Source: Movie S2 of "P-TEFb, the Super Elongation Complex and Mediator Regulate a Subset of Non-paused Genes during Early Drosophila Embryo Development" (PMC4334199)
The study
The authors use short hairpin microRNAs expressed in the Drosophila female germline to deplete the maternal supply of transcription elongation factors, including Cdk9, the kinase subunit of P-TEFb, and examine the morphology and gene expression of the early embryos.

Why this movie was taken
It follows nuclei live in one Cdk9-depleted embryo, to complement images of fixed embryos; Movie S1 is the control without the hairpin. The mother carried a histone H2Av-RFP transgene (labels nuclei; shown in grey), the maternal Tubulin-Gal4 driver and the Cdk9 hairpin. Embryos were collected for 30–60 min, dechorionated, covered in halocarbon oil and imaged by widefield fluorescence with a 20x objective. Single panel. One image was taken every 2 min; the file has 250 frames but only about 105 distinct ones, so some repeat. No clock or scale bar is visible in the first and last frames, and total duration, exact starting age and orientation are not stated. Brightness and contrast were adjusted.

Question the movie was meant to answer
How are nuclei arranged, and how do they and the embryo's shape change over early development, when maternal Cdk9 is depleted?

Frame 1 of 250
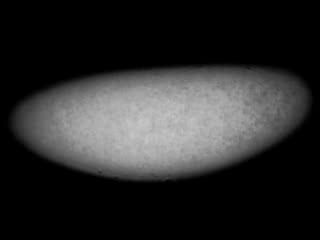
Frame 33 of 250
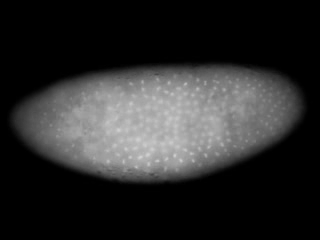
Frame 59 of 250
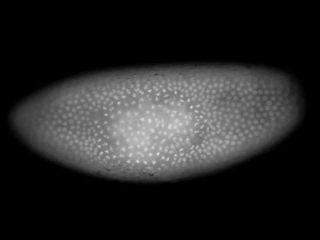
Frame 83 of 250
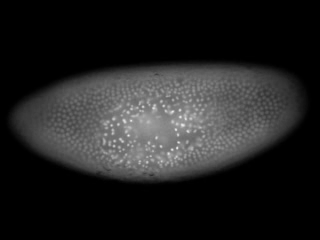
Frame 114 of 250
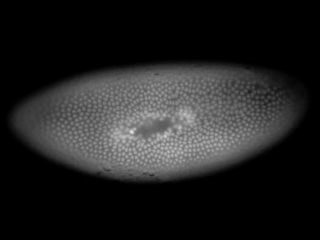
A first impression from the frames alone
The mid-embryo stays almost one full cycle behind the poles. Seen: at frame 50 small daughters are re-forming in the centre while both ends already show mitotic figures. The same arrangement returns at frame 71, with packed small daughters at the gap and condensed nuclei toward the ends. Inference: the lag may saturate near one cycle because a new wave cannot overtake the refractory tail of the old one. If so, the interphase of central nuclei is set by the arriving wave rather than by their own readiness. That could explain why losses concentrate where the waves meet.

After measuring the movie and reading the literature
Mid-embryo nuclei divide later than the ends
In one Cdk9-depleted fly embryo the middle divides about 7 to 15 minutes after the ends at the twelfth nuclear division, later than in the one control embryo, but by the next division one of two measures no longer separates the two embryos, and this kind of central delay is already known.

First, what cannot be settled. There is one Cdk9-depleted embryo and one control, imaged every 2 min at unstated temperature, and no single nuclei were tracked. Cause and mechanism are untested.

In early fly embryos nuclei divide in waves from both ends. The first reader noted that the middle of this embryo runs almost a cycle behind. The pattern is there: at frames 50 and 71-74 the ends are in or just past a mitosis while small packed nuclei fill the middle. I timed it by chromosome condensation and by the rise in nuclear density, in three strips.

At mitosis 12 the middle lags by 6-15 min in the Cdk9 embryo and 1-6 min in the control; longer in 3 of 3 strips by both measures. The largest midline value, 18.6 min, is 0.86 of a cycle, but the midline mean is 0.68 by condensation and 0.43 by density. So 'almost a full cycle' is the extreme. At mitosis 13 the difference between embryos nearly disappears by density (6.6-8.7 against 6.4-8.5 min) and is absent in one of three strips by condensation.

Does the lag saturate? From mitosis 12 to 13 it does not grow in 3 of 3 Cdk9 strips and grows in 3 of 3 control strips, by both measures. That is one step in one embryo, not a plateau. Whether the wave cuts central interphase short depends on the measure: condensation says shorter in 19 of 21 central bins, density in only 6 of 11. An inherited delay with a normal cycle, or early condensation of damaged nuclei, fits as well.

Do losses fall where waves meet? A central hole is visible and a small central cluster in the control. But only 2 of 7 low-density Cdk9 tiles were among the latest to divide, and 11 of 13 latest tiles kept their nuclei. Lateness alone does not predict loss.

The paper's movie legend already reports the central fallout, says it was often seen in controls, and suggests the H2Av-RFP transgene. The lag itself is not in the text searched or in Figures 1, 2, 6 and 7. The nearest paper opened, PMC13197460, describes colliding waves, a lagging crowded centre and central holes at 29 C; PMC3813724 describes waves that slow each cycle.

Verdict: a real but known kind of asynchrony, larger than the control at one division in one embryo. A Cdk9 effect cannot be claimed. Several embryos per genotype at one temperature, imaged every 15-30 s with nuclei tracked, would test the cap.

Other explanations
1. Normal central cycle plus an offset set before M12 (about 55%). For: density slope 0.88, central density interval 20.1-22.5 min against 21.7-22.8 at the poles in Cdk9, and 19.2-20.7 in the control centre. Against: condensation intervals shorter in 19 of 21 central bins.
2. Arriving wave shortens central interphase (about 15%). For: those 19 of 21. Against: 6 of 11 by density, and the lower strip differs by only 0.6 min by condensation.
3. Central nuclei condense early and stay condensed, so the metrics disagree (about 30%, may overlap 1). For: bright nuclei at u32-36 that sink. Untested: no nuclei tracked.
4. Fewer nuclei per cytoplasm after early fallout. Not excluded.
5. Temperature, hypoxia or light. Cdk9 pole cycle 20-23 min against about 16-18 in the control; temperature not stated. Not excluded.
6. Cdk9-specific slowing (about 12%). 1 embryo against 1, and M13 density lags nearly equal.
7. Artefact. Frame repetition rejected; pole-first order appears in both movies by both metrics. Haze defeats midline M11, and the Cdk9 hole removes central density bins.

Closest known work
Nearest, opened in part: PMC13197460, 29 C embryos with Histone-RFP (His2Av): two colliding polar waves, lagging and crowded centre, mitotic failures concentrated where crowding and delay overlap, central holes. Same: nearly all components. Differs: heat, many embryos. Left as new: only a one-step non-growth of the lag in one Cdk9-depleted embryo.
PMC3813724 (opened in part): wild-type waves from both poles slow each cycle; its model has a refractory interphase. Same: growing lag in control S1. Differs: no non-growing lag in the passages read.
PMC3616919 (opened in part): middle nuclei have slightly longer cycles 7-13; engrailed mutants show lags not exceeding one cycle, in variable places.
PMC4999262, PMC9691596 and PMC6499673 (known from reference lists) were not available, so the wave literature is not fully checked.

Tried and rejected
First broad-strip maps: mixed lateral and midline timing. Unguided density timing: locked on the wrong rise in central Cdk9 and several control bins; replaced by a search near the local condensation peak, so the two metrics are not fully independent. The earlier contrast of slopes 0.68 and 1.80 is withdrawn as main evidence: by density it is 0.88 and 1.06. The earlier claim that lag is several times the control is narrowed to M12. The claim that late-dividing areas are where loss falls is withdrawn as a rule: tile test 2 of 7 and 0 of 1. An extra central division at u19-21: density falls by u22, no evidence.

